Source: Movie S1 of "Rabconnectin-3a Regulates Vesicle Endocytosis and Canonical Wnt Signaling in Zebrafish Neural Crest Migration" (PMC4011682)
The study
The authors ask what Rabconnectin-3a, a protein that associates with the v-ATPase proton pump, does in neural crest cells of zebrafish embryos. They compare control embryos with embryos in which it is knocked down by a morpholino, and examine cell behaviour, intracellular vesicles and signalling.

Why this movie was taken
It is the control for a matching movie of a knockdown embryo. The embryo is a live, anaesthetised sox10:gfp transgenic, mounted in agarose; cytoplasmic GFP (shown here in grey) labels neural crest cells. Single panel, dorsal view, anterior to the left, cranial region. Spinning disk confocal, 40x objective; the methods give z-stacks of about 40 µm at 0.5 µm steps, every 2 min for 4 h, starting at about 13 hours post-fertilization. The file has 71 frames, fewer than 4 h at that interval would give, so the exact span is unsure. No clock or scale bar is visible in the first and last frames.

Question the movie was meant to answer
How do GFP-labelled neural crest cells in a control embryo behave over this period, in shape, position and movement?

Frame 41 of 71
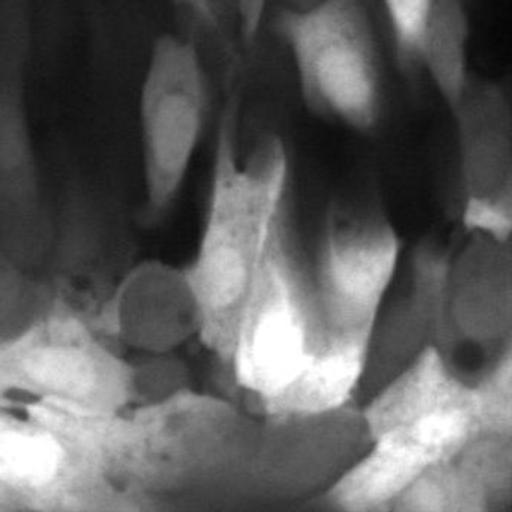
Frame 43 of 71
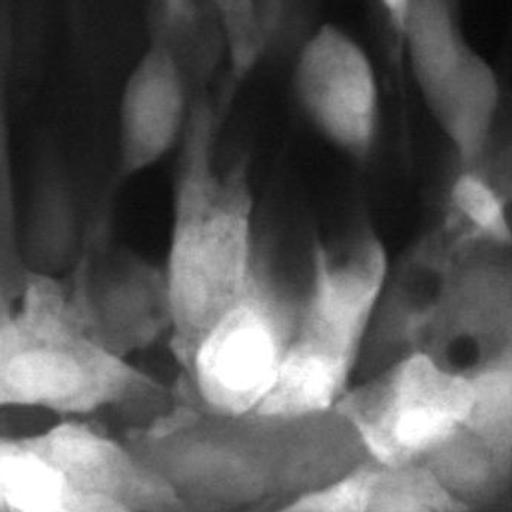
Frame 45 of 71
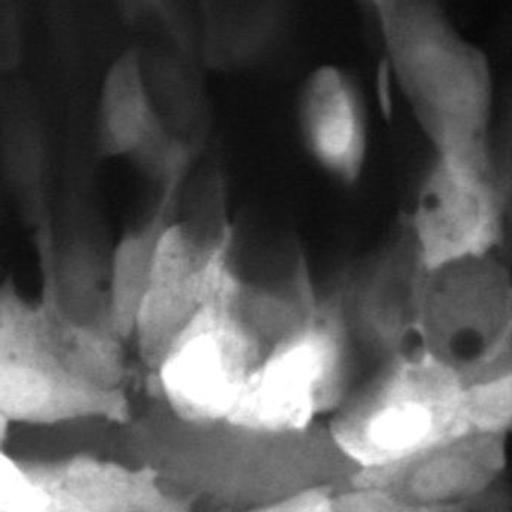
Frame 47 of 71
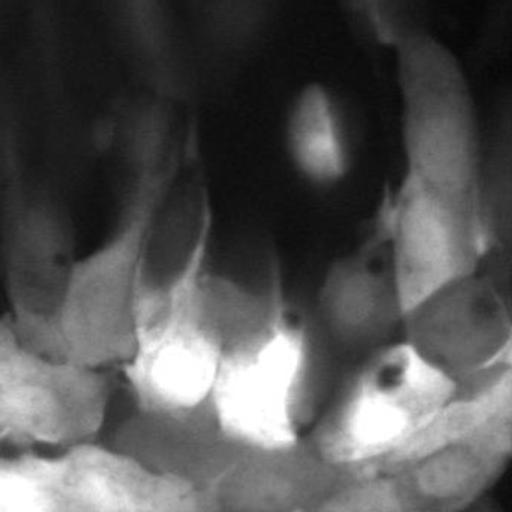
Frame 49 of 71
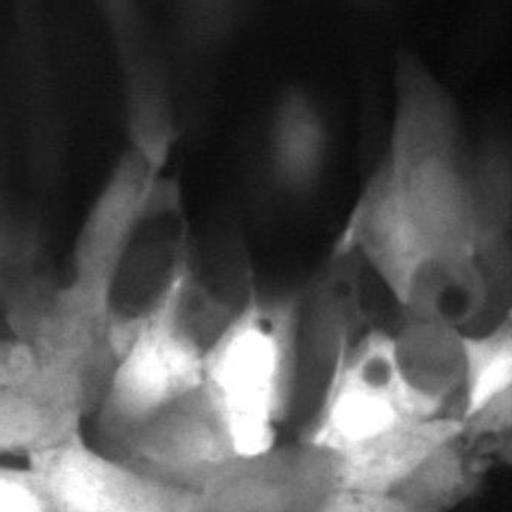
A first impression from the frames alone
A large vacuole appears to form at the contact with an already vacuolated low-GFP neighbour. Seen: in frame 45 a thin GFP-rimmed hollow projects from the arc cell's medial edge, right beside the dim round cell and close to that cell's own large dark vacuole. By frame 47 the hollow lies in the arc cell's cytoplasm, crossed by a thin strand. By frame 49 it is a smooth round vacuole near the nucleus. The dim cell keeps its own vacuole, so that vacuole was not simply handed over. Inference: the notes favour macropinocytosis from a free ruffle, but the location also allows contact-dependent uptake, such as biting off part of the neighbour, engulfing low-GFP debris, or sealing a pocket of intercellular fluid. Established: migratory neural crest cells can engulf dead-cell debris in zebrafish. Uptake is not proven; a vacuole already present above or below the plane could come into focus.

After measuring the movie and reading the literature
Neural crest cell may gulp a fluid pocket
In one cell of one normal zebrafish embryo, a dark gap beside a migrating neural crest cell becomes ringed by a thin rim and is then replaced by a large round vacuole inside the cell, which looks more like taking in fluid than biting a neighbour, although the three-dimensional images needed to prove uptake are not available.

The tests that would prove uptake could not be run. There is no z-stack, membrane label, fluid tracer or death reporter, only one displayed plane of cytoplasmic GFP. What follows is one event in one cell of one control embryo.

What is seen: in frame 43 the cell's medial tip is smooth. In frame 44 a dark wedge lies where it meets two dim neighbours. In 45 a rim encloses a dark lumen in the same place, outside the cell's smooth outline. In 46 the hollow is inside the cell as two lobes with a bright strand; in 47 it is one indented hollow; by 48 it is nearly round. It moves from about 94 to 46 pixels from the nucleus over frames 45-48 and then keeps station. It stays 25-29 pixels wide to frame 63.

The first reader's observation holds, with the correction that the loop forms over a gap at a three-cell junction. Wedge and loop lumen (53, 51) are darker than the dim neighbour's cytoplasm (84-88), which favours enclosed fluid over a bite. Several measurements are less tidy. The sides of the rim are barely brighter than the dim cell, so whose rim it is remains open. The lumen reads 83-88 in frames 48-49, near the neighbour's level, before falling to 53-65. The outline is less round again in frame 51. Debris without GFP would be invisible.

The main rival is an existing vacuole drifting into the plane. Focus or cells do shift between 45 and 46, when the neighbour's vacuole loses contrast. A drifting sphere does not predict a loop outside the cell, then lobes, then a round body. I put fluid uptake at about 60% and focus at about 25%.

A contact trigger is not supported. Of three candidate events in this movie, one is at a junction and two are at freer edges (frames 44-45 and 69-71), and those two are linked across frames less securely. The knockdown movie has many large vacuoles but no complete sequence in the windows I examined, 0 of 1 movie.

The passages I read use this movie only for tracking. Figure S5, from the same experiment, shows cell arms around dark pockets without comment. The endosome figures opened are stills. The nearest opened papers are the source itself and a review on Wnt, v-ATPase and macropinocytosis. My searches found no live description in zebrafish crest, but they covered open papers only and missed two reports I recall. It is a probable new case of a known kind, of modest interest.

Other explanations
(1) An existing vacuole of the arc cell comes into the plane (about 25%). FOR: focus or cells shift between 45 and 46; vacuoles are common; the plane is single. AGAINST: a sphere changing focus does not predict a loop outside the cell outline, then lobes with a strand, then a round body. Needs the z-stack.
(2) Uptake of GFP-negative or low-GFP debris (about 10%). FOR: lower lumen in 45 reaches 90-108 and the vacuole reads 83-88 in 48-49, both near dim-cell cytoplasm; GFP-free debris is invisible. AGAINST: these values may be out-of-focus rim or haze; in 50-55 the vacuole is 53-65; no debris is seen in the gap. Not testable here.
(3) Biting off living neighbour (about 5%). FOR: position and the same grey values. AGAINST: darkest lumen 51 in the loop and 53-65 later, below neighbour cytoplasm at 84-102; no visible loss from the neighbour. GFP quenching after closure is not excluded.
(4) Hand-over of a neighbour's vacuole: disfavoured; vacuoles are still seen in both dim neighbours afterwards, but not continuously in focus (included in rival 1's remainder).
(5) Splice, saturation or display artefact: no sign. Frame differences run on without a jump and 2-3% of pixels are saturated.

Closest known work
Nearest opened: PMC4011682, the source. Same movie and endocytosis topic; it measures endosome size with markers and does not describe how control vacuoles arise. What is left as new is one visible gap-to-vacuole sequence. PMC9144176, opened at passages: review tying Wnt, v-ATPase and macropinocytosis in cancer cells and Xenopus; a search for 'neural crest' returned no such passage. PMC2818709, opened by keyword: zebrafish neural crest live imaging; no match for vacuole, macropinocytosis, bleb, engulfment or vesicle. Abstract openings only: PMC10615368 (macropinocytosis and Wnt, Xenopus), PMC12912265 (macropinocytosis in zebrafish yolk cell), PMC13522565 (zebrafish epithelia clearing apoptotic cells). Leads from memory, not found in the searches: chick cranial crest internalising cadherin-6B partly by macropinocytosis; zebrafish migratory crest phagocytosing dead cells. Either could make this ordinary.

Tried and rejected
Neighbour bite (loop and later lumen darker than neighbour cytoplasm, but 83-88 in frames 48-49 is close to it). Hand-over of a neighbour's vacuole (both neighbours show vacuoles later, with gaps in focus). Splice or saturation artefact. Enclosed-hole search before frame 45: blank, but it also misses visible hollows, so unused. Clean cup closure in Movie S2: vacuoles abundant, a dark pocket between cells in 36-39, no unambiguous conversion in the windows inspected. Matching Figure S5 panels to movie frames to fix time and plane: not reliable.

